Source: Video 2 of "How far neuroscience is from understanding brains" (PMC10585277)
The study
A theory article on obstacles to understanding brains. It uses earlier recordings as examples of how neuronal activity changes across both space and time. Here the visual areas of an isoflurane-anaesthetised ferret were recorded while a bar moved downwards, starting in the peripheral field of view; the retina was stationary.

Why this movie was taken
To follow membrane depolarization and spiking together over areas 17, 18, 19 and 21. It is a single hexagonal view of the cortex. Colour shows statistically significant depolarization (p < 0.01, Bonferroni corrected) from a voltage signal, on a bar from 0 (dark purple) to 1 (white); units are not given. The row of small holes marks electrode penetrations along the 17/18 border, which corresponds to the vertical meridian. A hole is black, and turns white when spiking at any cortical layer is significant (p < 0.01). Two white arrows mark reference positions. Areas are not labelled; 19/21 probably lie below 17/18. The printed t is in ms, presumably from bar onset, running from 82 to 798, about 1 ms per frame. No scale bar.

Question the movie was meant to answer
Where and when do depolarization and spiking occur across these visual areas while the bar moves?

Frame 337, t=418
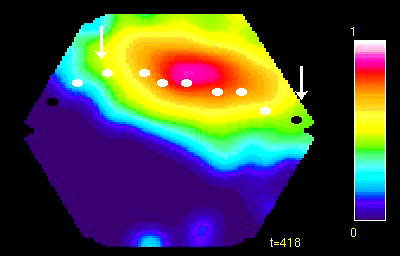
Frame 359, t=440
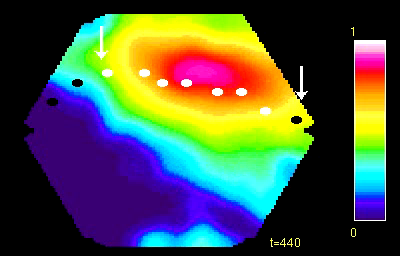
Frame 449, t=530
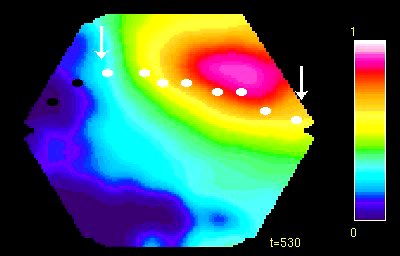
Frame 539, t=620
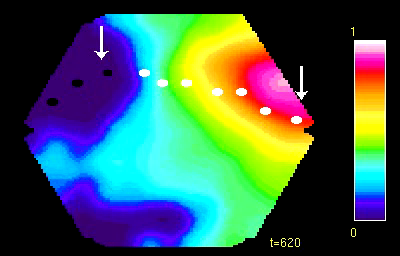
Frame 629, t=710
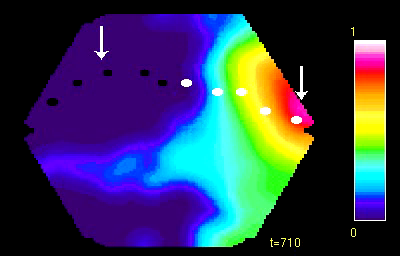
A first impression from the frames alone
Late depolarization is the inverse of the first response: the two zones that responded first stay dark while the strip between them is depolarized. Seen: at 82-102 ms excitation sits in two zones, the starting end of 17/18 and a zone at the far 19/21 edge, with a weak gap between. From about 450-470 ms and again at 606-674 ms, excitation reaches back to the starting end only through the strip between these zones. Both originally responding zones lack significant depolarization, and most of the old 19/21 zone never recovers. Known: inhibition follows excitation over the same cortex with a delay in this preparation (PMC5360108). Inference: both maps may keep a retinotopic trace of suppression where the bar started, and later excitation flows around it. The strip may represent field flanking the bar's path. The notes describe the retreating margin and the strip separately, but not this matched inversion.

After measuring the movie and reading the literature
Excited cortex goes quiet; strip between stays active
In two of two ferret movies of a downward-moving bar, the two visual map zones that responded first are quiet late in the trial while the cortex between them is mildly active, which fits the delayed inhibition already known to follow excitation over the same cortex.

What is missing comes first. The unthresholded signal for animal 410, another bar start position, a probe flash and recordings in 19/21 were not available, and the 2009 data paper could not be opened. Cause is therefore untested.

A bar moving down the vertical meridian is mapped on the 17/18 border and again on the 19/21 border. The first response (82-102 ms) has two hot zones with a weak strip between. At 606-674 ms this is reversed: 0% of the early 17/18 zone and 17% of the 19/21 zone is significant, against 89% of the strip. Profiles are anticorrelated in 13 of 13 columns, and 1 of 49 shifted profiles does as well.

The finding as written is too broad. The 17/18 start is still 80-91% significant at 440-500 ms. The strip responded more strongly at 130-140 ms than later, and its left part was silent from 180 to 430 ms. So the match is between the first 20 ms or so and the period around 600-675 ms.

The main movie shows only significant depolarization, so it cannot tell suppression from absence. Video 3, a downward bar with signed values, repeats the late pattern, making 2 of 2 movies. Against a baseline SD of 1.5 units, 17/18 falls below -3 from 519 ms and 19/21 from 585 ms; the left and middle strip never does. The negative patch then spreads along 17/18. This looks like a wake following the bar, not a scar where it began. Against this reading, the right part of the strip also goes negative late, Video 3 is captioned a derivative, and animal identity is unknown.

Timing disagrees between movies. In the main movie the left 19/21 zone is lost at 158-166 ms; in Video 3 it stays positive past 320 ms and turns negative after 17/18. Early 19/21 silence is thus 1 of 2 and is not claimed.

Most of this is known. The source paper captions Video 3 'inhibition chasing the excitations from 500 ms'. PMC5360108 reports net inhibition over the same territory as excitation, about 138 ms later for peripheral bars. PMC3691547 reports that the signal eventually becomes negative and that both borders map the vertical meridian. These predict two quiet zones. What remains is the weakly depolarized corridor, near 18/19 by eye from Fig. 9, reached from the right at about 446-464 ms in the main movie. Whether it is spared from inhibition, or simply never strongly driven, is open.

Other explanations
1. Plain departure of the bar: excitation moves right and significance ends. Seen for 17/18 in the main movie, where loss marches from 490 to 798 ms. It does not explain values below baseline in Video 3, but the main movie alone cannot exclude it. About 0.2 as the whole account.
2. Static suppression tied to the bar's start (the reader's emphasis). Against it in 17/18: the negative patch and the loss of significance both move with the bar. Not excluded in 19/21, where the left zone stays mostly dark after 166 ms. About 0.07.
3. Display, threshold, baseline drift or subtraction artefact. The zones were strongly coloured early, so detectors work, and Video 3 is graded; slow drift could still add to its negativity. About 0.08.
4. Special late input to the strip (feedback or spread along 18/19). For: it is silent at 180-430 ms, then returns from the right at 440-464 ms. Against: it is weaker than its own early response at the left, and the right of 19/21 turns on at about the same time (438-450 ms), so the late input is wide, not strip-specific. May coexist with the wake.

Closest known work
NEAREST: PMC5360108 (opened). Same group, areas and bar conditions, including bars from the periphery. Net inhibition 'roughly replicated' the preceding net excitation, a 'similar moving NINH' followed behind it, and both 'occupied identical network territory', delayed 138 +/- 26 ms for peripheral bars. Left as new: only the late, mildly depolarized corridor between the two quiet zones, not described in the passages read; its Fig. 6 maps and movies were not seen and may show it.
PMC3691547 (opened): single downward bars included; the dye signal 'eventually becomes negative' after mapping; vertical meridian on both 17/18 and 19/21 borders. Differs in focus (occlusion); its Fig. 2 image was not seen.
PMC4987378 (opened by keyword): spiking to the same stimuli; no such comparison in passages read.
PMC2936513 (opened by keyword): model of moving squares; nothing on complementary zones in passages read.
Harvey et al. 2009, PMC2742661: origin of the data, not in the open collection, so untested; it could show this.

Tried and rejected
- Early 19/21 silence as a general feature: dropped. Main movie lost at 158-166 ms; Video 3 still +16 to +24 through 320 ms and negative only from 585 ms, after 17/18 at 519 ms.
- Left-half map correlation alone: the bar's rightward drift lowers it anyway. Column profiles with a shift null used instead.
- Whole-field correlation returned nan; not used.
- First Video 3 ROI medians were badly placed as the surface sinks and partly masked by shading. Replaced by profiles, rows and smaller boxes. Shaded pixels remain missing and the 3D view shifts with height, which may blur zone edges, especially the right strip.
- A start-pinned trace: rejected for 17/18.
- Videos 1 and 5 as controls: unsuitable stimulus and duration.

